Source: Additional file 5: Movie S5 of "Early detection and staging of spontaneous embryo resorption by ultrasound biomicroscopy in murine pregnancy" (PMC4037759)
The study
The authors follow pregnancies of wild-type C57BL/6 mice with repeated high-frequency ultrasound of isoflurane-anaesthetised females, comparing normal conceptuses with ones they class as undergoing spontaneous resorption (numbered R1 to R23), and check selected sites by histology.

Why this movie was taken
It shows one numbered conceptus, R15, on two successive days beside a normal embryo. Left panel: normal embryo; right panel: R15. The section labelled Day 9 comes first, then Day 10. Days are days of pregnancy (day 5 = implantation sites first seen). Images are greyscale: brighter means stronger echo, and fluid is dark. Colour Doppler, which reports blood flow, is also used. No treatment was given. Depth scales are in mm; panels may differ in magnification. These are edited live scans, not a continuous time-lapse; no clock is visible. The small headers in the Day 10 section give other day and group labels, so whether both panels come from one litter is unsure.

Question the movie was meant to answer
How do the size, form, surrounding fluid and heart activity of R15 compare with a normal embryo on each day?

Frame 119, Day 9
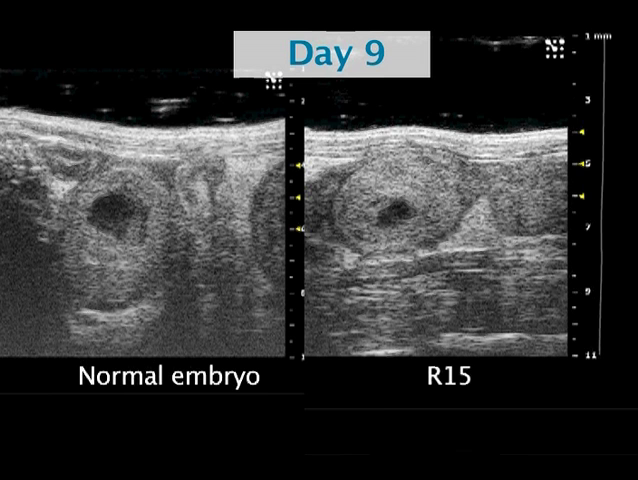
Each conceptus lies in its own swelling of the uterine horn, imaged through the mother's abdominal wall. The maternal stroma around it has transformed into decidua, a dense, echo-rich tissue that supports and encloses the embryo until the placenta takes over. Inside, the embryonic membranes enclose fluid, which returns little echo. From other work, a mouse embryo at about this age is folding and turning, its heart is starting to beat, and it relies largely on the yolk sac for exchange. Continued growth then depends on the heart driving blood through the yolk sac and forming placenta. The comparison asks whether R15 keeps up in size, fluid and heartbeat, or fails and begins to be resorbed.

On day 9 both sites have decidua around a fluid space, so R15 has implanted and formed a chamber. Its cavity is smaller, roughly 1.1 mm across against about 1.4 mm in the normal site on matching depth scales, and it sits within a thick, rounded decidua about 4 mm wide. R15 may be lagging in expansion, but an off-centre scan plane in either site could produce a difference this small. Neither embryo's body is clearly resolved, and one still cannot show a heartbeat, so R15's viability remains open. The decidua shows no obvious breakdown.

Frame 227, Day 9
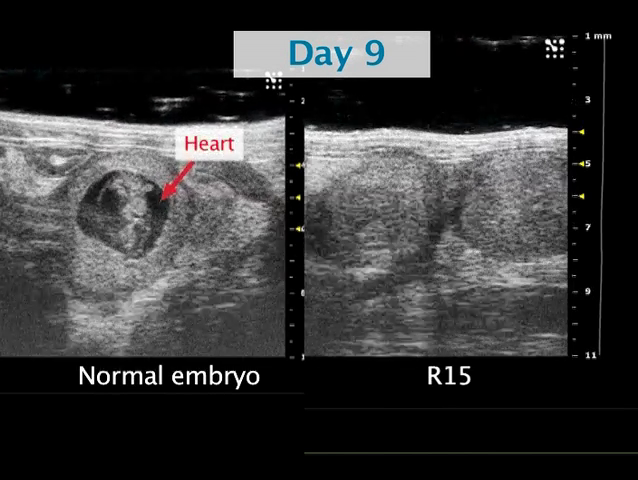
The normal conceptus has expanded its chamber and built a substantial embryo inside it, while R15 is clearly smaller. As the scan moves into the normal site, the embryo's body appears as folded, echo-rich tissue surrounded by fluid, in a chamber about 3 mm across. The authors mark its heart at the body's edge, beside the fluid. These stills do not resolve beating, so the heart is identified by their label.

R15's chamber reaches only about 1.5 to 1.7 mm in its widest views, with a small mound of tissue under a thin crescent of fluid. That tissue is probably a small embryo with its membranes, and no heart is marked. The cavity vanishes and returns as the plane sweeps through the decidua, so its absence now is not collapse. The earlier 1.4 mm for the normal site was an off-centre cut and understated the gap. R15 has probably slowed or arrested, though simple developmental delay remains possible; its decidua still looks intact.

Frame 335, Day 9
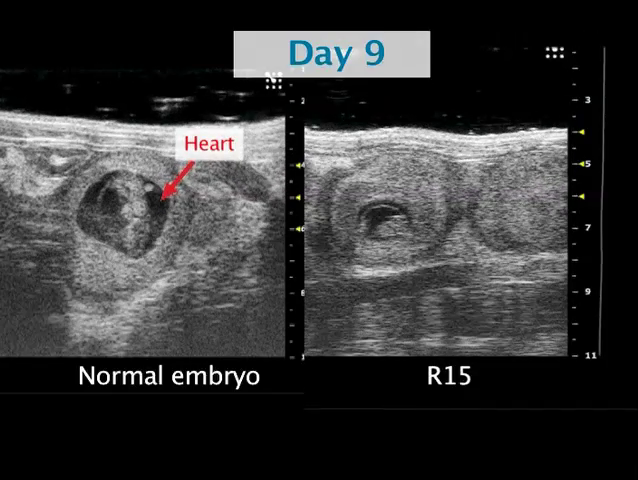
R15 has built extraembryonic membrane as well as a small embryo: its chamber contains a low mound of tissue and, in several planes, a thin echo-rich arc running just beneath the roof with fluid on both sides. That arc is probably yolk sac or amnion, so R15 is not simply an empty decidual swelling. The chamber stays near 1.6 mm across against about 2.9 mm in the normal site. Short recordings of both conceptuses replay here, so the unchanged sizes add no new growth measurement; the gap rests on the widest planes of one sweep through each site.

R15's decidua still forms a rounded, continuous layer, so maternal support shows no visible breakdown while the embryo lags. In the normal conceptus, a small echo-rich spot beside the marked heart comes back at the same point of every replay. It is probably local anatomy in that plane and gives no evidence of beating. No heart is identified in R15 in this section. The authors' later study reports that R15 was first detected on day 9 by a small embryonic vesicle relative to its littermates and by a reduced heart rate (PMC6953269). That favours an embryo failing while its heart still beat over one already dead, although this movie does not show the beat.

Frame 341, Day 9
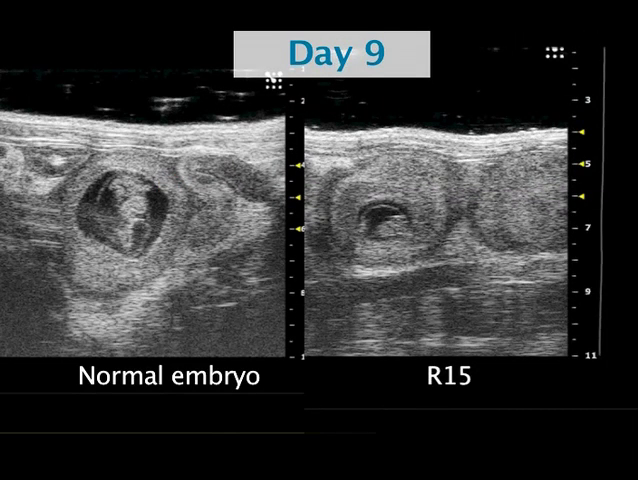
Neither conceptus grows or deteriorates here. The normal panel jumps to another plane of the embryo, shown by the simultaneous change in the neighbouring maternal tissue. This plane cuts a compact, echo-rich body with a dark pocket about 0.5 mm wide at its deeper end. The pocket could be a brain vesicle or another fluid-filled space within the embryo, or fluid caught between its folds; one section cannot decide. A thin membrane, probably amnion or yolk sac, still crosses the fluid on one side. Either way, the normal embryo has more internal structure than R15's simple mound.

The small bright spot beside the heart goes with the plane, as local anatomy would.

R15 shows the same 1.6 mm chamber, low mound and arching membrane inside intact-looking decidua. Its view is already held still, so this steadiness says nothing about whether the heart moves: without a visible heartbeat in either panel, the movie itself cannot separate arrest from delay.

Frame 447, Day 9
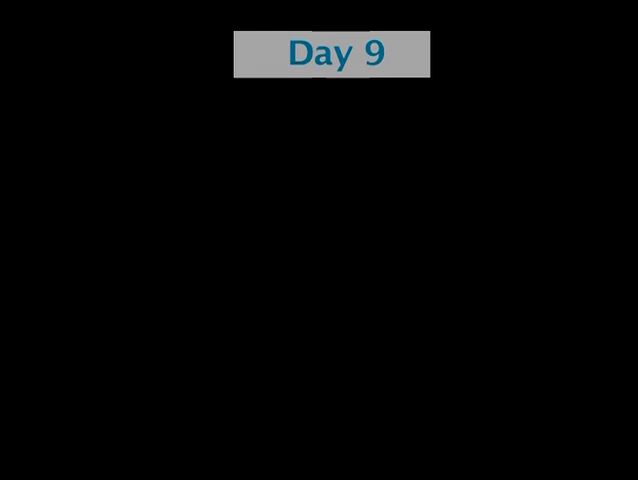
Neither conceptus can show change before the day 9 section ends, because both views are held as stills; the blank view that follows is an edit, not a loss of tissue or fluid. In the stills the normal embryo occupies a chamber about 2.9 mm across, while R15 has its low mound and arching membrane in one about 1.6 mm across, within continuous decidua.

Day 9 therefore establishes that R15 is small and simple in form, but the frames do not show whether it is alive. The maternal decidua can outlast a failing embryo for a time, so its intact look is weak evidence of viability. From other work, the next day is demanding: the embryo increasingly needs its own circulation to carry nutrients and oxygen from the yolk sac and developing placenta. A delayed embryo should grow and show heart activity by day 10, whereas one arrested at this form should stay small or begin to lose its form and fluid. Slow failure lies between these, because tissue can die while the heart still beats, so a heartbeat on day 10 would not by itself prove health.

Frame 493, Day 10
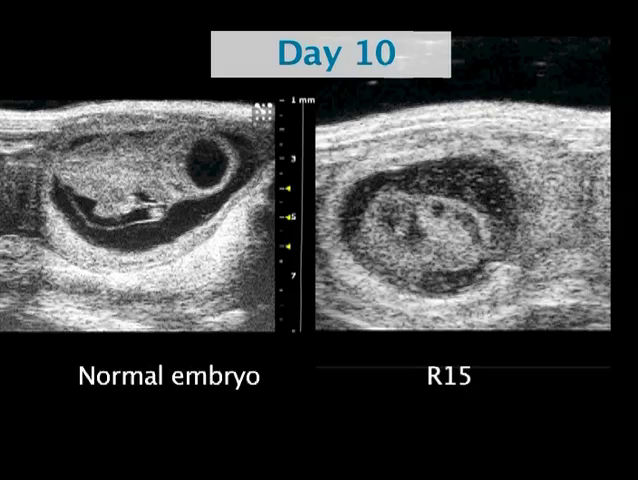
By day 10, R15 appears to have continued growing after day 9: its low mound is now a rounded body with several internal dark spaces and a curved rim, surrounded by fluid. That makes complete arrest on day 9 less likely and favours delay or slow failure, though R15's panel has no scale, so I cannot measure its growth.

The normal chamber is now roughly 7.5 mm across. It holds a large tissue mass, probably embryo plus some developing placenta, and a smooth-walled fluid space about 1.5 mm wide, perhaps a brain vesicle. A thin membrane, probably amnion or yolk sac, borders the body in clear fluid.

R15's body is less sharply defined, and its fluid carries scattered fine echoes. These could be shed cells or blood from a failing conceptus, but different gain could also produce them. Its dark spaces could be vesicles, heart chambers or early tissue breakdown. This single view shows no heartbeat, so viability is still undecided.

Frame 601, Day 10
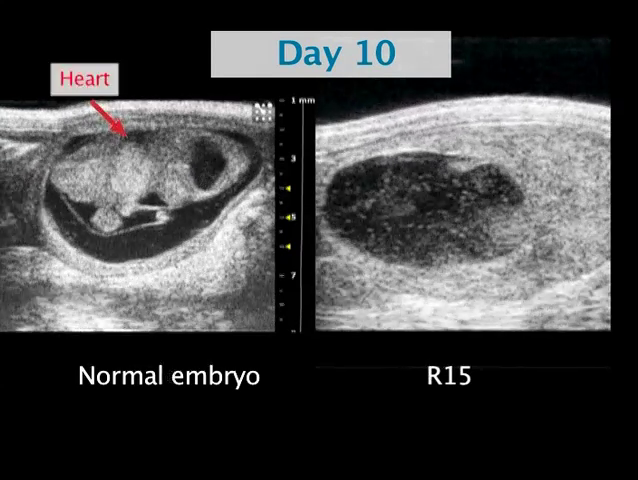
R15 has built a curled embryo by day 10. Successive planes show a C-shaped body wrapped around a fluid-filled hollow, with a small dark vesicle at its deeper end in some views. Folding this far requires an organised body axis, so R15 stayed alive and developing after day 9, although it may have died since. The largest dark space is probably the hollow of the curl, which weakens my earlier suggestion of tissue breakdown. The body's absence now is the plane passing its edge: it had already vanished and returned once.

Fine echoes fill R15's fluid across these planes, while the normal embryo's fluid stays nearly clear. Shed cells or blood would fit a failing conceptus, but different gain remains possible.

The normal embryo's round space shrinks in some planes, as a closed brain vesicle would. The authors mark its heart at the body's edge; R15's heart is unmarked, and these stills resolve no beating in either embryo.

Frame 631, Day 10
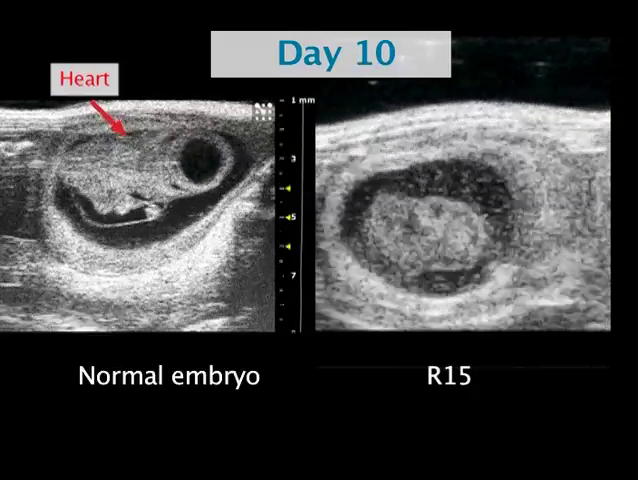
R15 has built a curled embryo and wrapped it in membrane, so its development by day 10 went well beyond a simple mound. As the scan crosses its chamber from one end, the plane meets isolated tips of tissue, then a thick C-shaped body, then sections enclosed by a thin, smooth membrane, probably amnion or visceral yolk sac. In other mouse embryos, turning brings the body inside these membranes, so R15 has probably turned. One section contains a discrete dark pocket, perhaps a brain vesicle or heart chamber. A short strand links the enclosed embryo to the chamber wall and could be a membrane attachment. The blurred mass that follows is probably an edge cut, not tissue dissolving.

My earlier remark that R15's body was poorly defined was too general: central planes show crisp borders. Fine echoes persist in its fluid. The normal embryo keeps its smooth round vesicle, about 1.4 mm across. R15's heart remains unidentified, so form alone cannot show whether it is alive.

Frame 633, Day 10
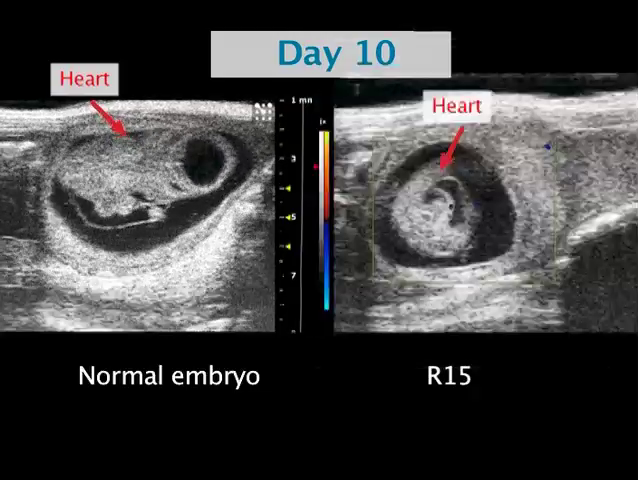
R15 has formed a heart that the authors can identify. They mark it in the outer part of the curled body, beside a thin arc of tissue that bounds a curved fluid space. The arc could be amnion or the wall of the pericardial cavity. A heart in an organised, curled embryo again argues against arrest on day 9.

Whether that heart still pumps is now being tested with colour Doppler. The sampled region covers the embryo and nearby decidua, yet no clear flow signal appears at the marked heart; one small speck near the decidual edge of the region could be maternal flow or noise. This fits a stopped or very weak heart, but one still could fall between beats, and slow embryonic flow may go undetected.

R15's fluid looks much clearer in this recording, so the earlier fine echoes were more likely a matter of gain or plane than shed cells or blood. The normal embryo is essentially unchanged.

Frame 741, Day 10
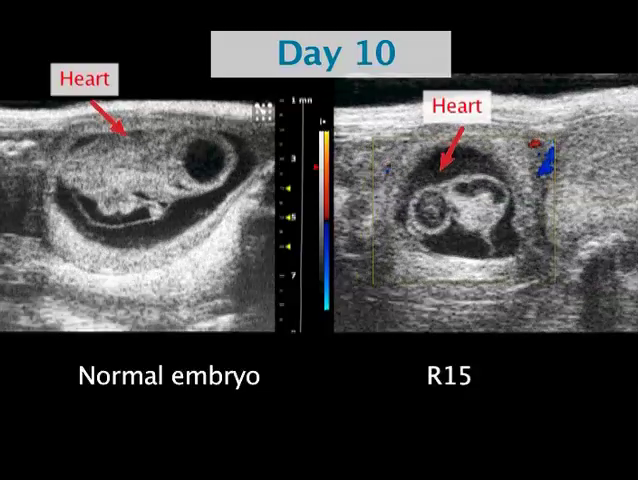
R15 probably has a working heart: a Doppler signal appears within the embryo on three separate crossings of the same region in one recording. It first lies between a ring-shaped part of the embryo and the larger mass beside it and disappears as the plane moves toward the chamber's edge. It then returns at that junction, and later shows as a smaller spot just inside the ring. The direction is the same each time. Its loss between crossings fits the moving plane, so it cannot be read as the interval between beats. Once, a much larger flash covers most of the embryo for a moment, together with specks below the chamber, as the plane jumps. That is probably whole-tissue motion, and it warns that motion can mimic flow here. Near the end the same recording starts again.

The ring has an echo-rich core, a dark gap and a thin wall. It could be the heart in its pericardial cavity, or trunk within amnion; the authors label a rather similar ring as pericardium in another resorbing conceptus of this study. The neighbouring mass holds dark pockets that could be brain vesicles. Maternal flow in both directions recurs at the outer edge of the decidua and says nothing about the embryo's circulation.

In the normal embryo, a lump that looks isolated in some planes joins the body in others, so it is probably a limb bud or tail inside the amnion.

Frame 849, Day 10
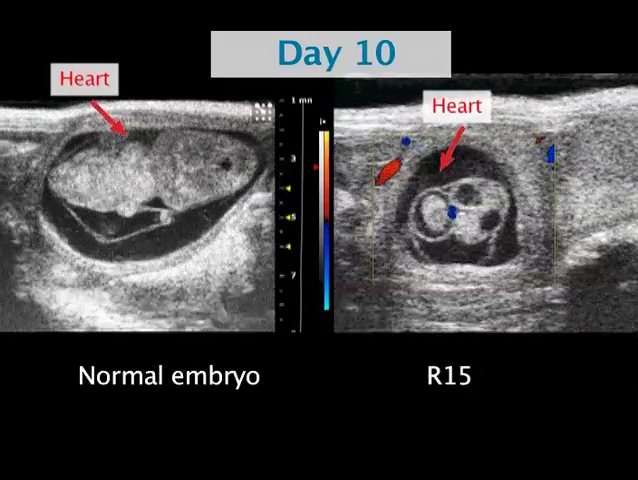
R15's heart was probably pumping when this recording was made, but nothing new is learned about its rhythm here because the same recording replays. The signal at the junction of ring and larger mass, the spot inside the ring and the brief flash across the embryo all come back in the same order and places. They are the same events seen again, so their return does not strengthen the case for flow. That case rests on repeated signal in one region during a single recording, always in one direction. The maternal signals also replay; within the recording they can be strong when the embryo shows none, so they do not simply mirror it. Tissue motion remains a possible contributor, and these frames give no heart rate or strength.

In the authors' later study, R15's heart was still beating on day 10, yet histology showed its tissues in a final stage of apoptosis, while the decidua was intact (PMC6953269). A beating heart therefore need not mean a healthy, merely delayed embryo. The ultrasound outline keeps crisp borders, and its brief blurring is an edge cut, but dying tissue at cell scale would not show at this resolution. The normal embryo shows only changes of plane.

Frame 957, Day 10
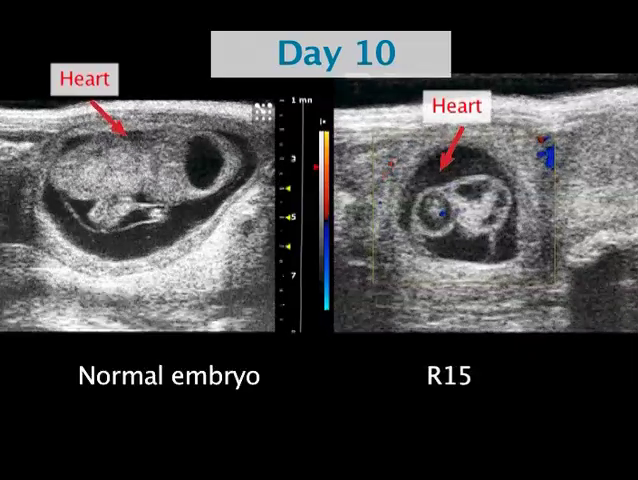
R15's embryonic signal again comes and goes in the same places, at the junction between ring and larger mass and then just inside the ring, as the same Doppler recording continues to replay. The maternal signals at the decidual edge repeat with it, so these are not further beats. All the embryonic signal reports one flow direction. The large flash across the embryo also returns once in each pass, at the moment the plane jumps, and is better explained by bulk motion than by blood.

Signal inside the ring makes the heart the likelier reading of this part: an echo-rich core, separated by a dark gap from a thin wall, would be the heart within its pericardial cavity, with the junction signal perhaps in a vessel entering or leaving it. Trunk within amnion, carrying a large vessel, would also fit. In another resorbing conceptus of this study, R16, the authors describe fluid in the pericardial sac compressing the heart a day later. R15's dark gap could be such fluid or a normal cavity; one recording cannot separate them. The frames give no rate or output.

The normal embryo shows no growth or collapse. Its vesicle and the neighbouring limb bud or tail change size as the same planes recur.

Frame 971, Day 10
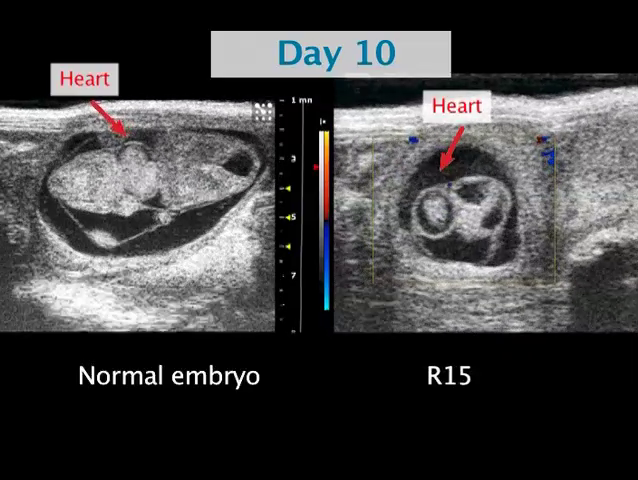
R15's circulation shows no new change: as the plane shifts through the ring, the Doppler signal inside it fades, and a faint speck then appears at the ring's upper junction with the larger mass. This ending is the same in earlier passes of the recording, so it marks the plane leaving the site of flow and cannot show the heart weakening. The ring's echo-rich core becomes clearer inside its dark gap and thin wall while the neighbouring mass barely changes. This could be a heart changing shape in its pericardial cavity, or a small plane shift through trunk inside amnion. The specks at the decidual edge remain consistent with maternal flow.

In the normal embryo, the plane crosses the edge of the closed vesicle and reaches a rounded bulge beneath the heart label, capped by a thin wall and fluid, probably heart and pericardium. The small lump separates from the body and comes to lie against the angled membrane as the plane moves. An obliquely cut limb bud or tail would do this, but contact with the membrane also allows a connecting stalk. Neither conceptus visibly deteriorates.

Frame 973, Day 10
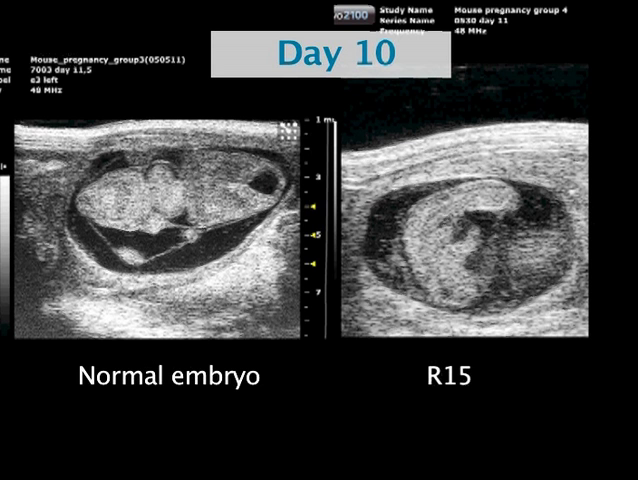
R15 has not changed form abruptly: the movie cuts from the Doppler recording to a still greyscale view, cut lengthwise through the curled embryo in a plane like those seen early in the Day 10 section. Blood flow is not sampled here, so the missing signal does not mean the heart stopped. The thick body bends around an irregular hollow, one end curling over it and a blunt lobe projecting inward, possibly heart, limb bud or part of the head. This continuous curve supports an organised body axis without gross breakdown.

Hazy echoes fill the deeper part of the chamber opposite the back, yet fluid elsewhere in the same image stays dark. Gain alone therefore does not explain this haze; partly cut tissue or membrane is likely, and cells or blood in the fluid remain possible.

The embryos come from different mothers. R15's header reads 0530, day 11, and the normal embryo's 7003, day 11.5; the authors' later study lists R15 under mother 0530, collected on day 10, and a separate mother 7003 (PMC6953269). The headers therefore appear to count about one day ahead of the paper, leaving the normal embryo about half a day older. That could explain part of the size gap.

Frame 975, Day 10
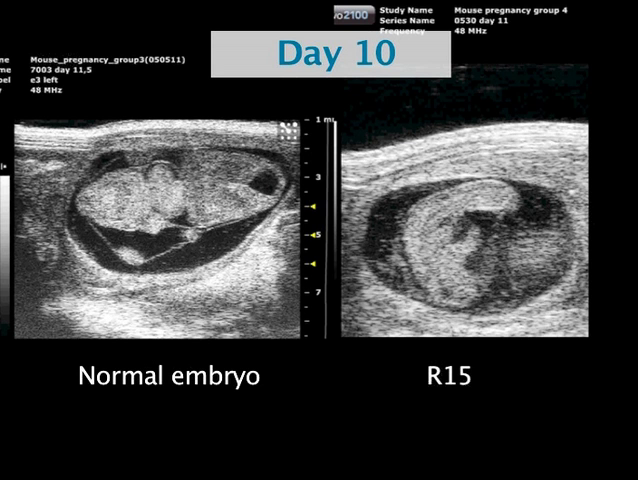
Neither conceptus can change here, because the same still image is being held; the slight difference in texture is not biological. R15's curled body, inward lobe and the small dark cleft beside it are therefore unchanged by definition, and the lobe's steadiness says nothing about whether it is a heart or whether it beats.

The hazy area opposite R15's back was also present in this position in earlier lengthwise planes of the same day. That fits partly cut tissue or membrane somewhat better than cells drifting freely in the fluid, although a settled clot would stay put too. R15's body has a smooth outer edge with fluid around it, so this plane shows no gross breakdown. An organised outline can hide cell death too fine for ultrasound, so form alone cannot tell a healthy, delayed embryo from one already failing.

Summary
Each embryo grows in a fluid-filled chamber inside maternal decidua. From other work, it first relies mainly on the yolk sac, then increasingly on its own heartbeat to circulate blood through yolk sac and placenta.

In the Day 9 section, the normal embryo was a folded body in a chamber about 2.9 mm across, with its heart marked. R15's chamber reached about 1.6 mm and held a low mound beneath an arching membrane, probably amnion or yolk sac. Its decidua looked intact.

In the Day 10 section, the normal chamber was about 7.5 mm long, with a large body, a closed vesicle and clear fluid. R15 had become a curled, membrane-wrapped embryo with several dark spaces, so it had not arrested at its day 9 form. Its heart was marked, and a small Doppler signal appeared on three crossings of one region in a single recording, which then replayed. R15's heart was probably still pumping. In the authors' later study it was beating on day 10 although the embryo was in a final stage of apoptosis (PMC6953269), so R15 was failing rather than merely delayed. The movie does not show that cell death or the later resorption.

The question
The movie answers this partly. The Day 9 views clearly show R15 with a smaller chamber, less fluid and simpler form. The Day 10 views show a curled body with crisp borders in several planes and fluid around it, but a less bulky and elaborate form than the normal embryo. R15's panel has no scale then, so its size cannot be measured. The Doppler signal makes a working heart probable, but the normal heart is identified only by label and no heart rate can be read, so heart activity cannot be compared. The later study reports that R15's heart rate was reduced when it was first detected on day 9 (PMC6953269). The Day 10 headers and that study place the two embryos in different mothers, with the normal one about half a day older, so part of the Day 10 gap may be age or litter. The later study also found R15's vesicle small against its own littermates on day 9.

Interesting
R15 changed from a mound to a curled embryo between sections, so a small chamber on day 9 need not mean death. I am fairly confident of the change, provided both sections show the same conceptus. Three-dimensional scans of age-matched littermates, followed by somite counts, would show how far development fell behind.

R15's Doppler signal always reported one direction and appeared inside or beside a ring that may be the heart in its pericardium. A brief flash across the whole embryo was probably motion. I am moderately confident the smaller signal is flow. Pulsed Doppler or M-mode at that site would give rate and waveform, and repeat scans with cell-death staining would show how long a heart beats in a dying embryo.

Haze opposite R15's back kept its position in the lengthwise views while fluid elsewhere stayed dark. Partly cut tissue or membrane is likeliest, but a settled clot or shed cells are possible; confidence is low. Sweeping neighbouring planes, then sectioning the same site for blood and dying cells, would decide.

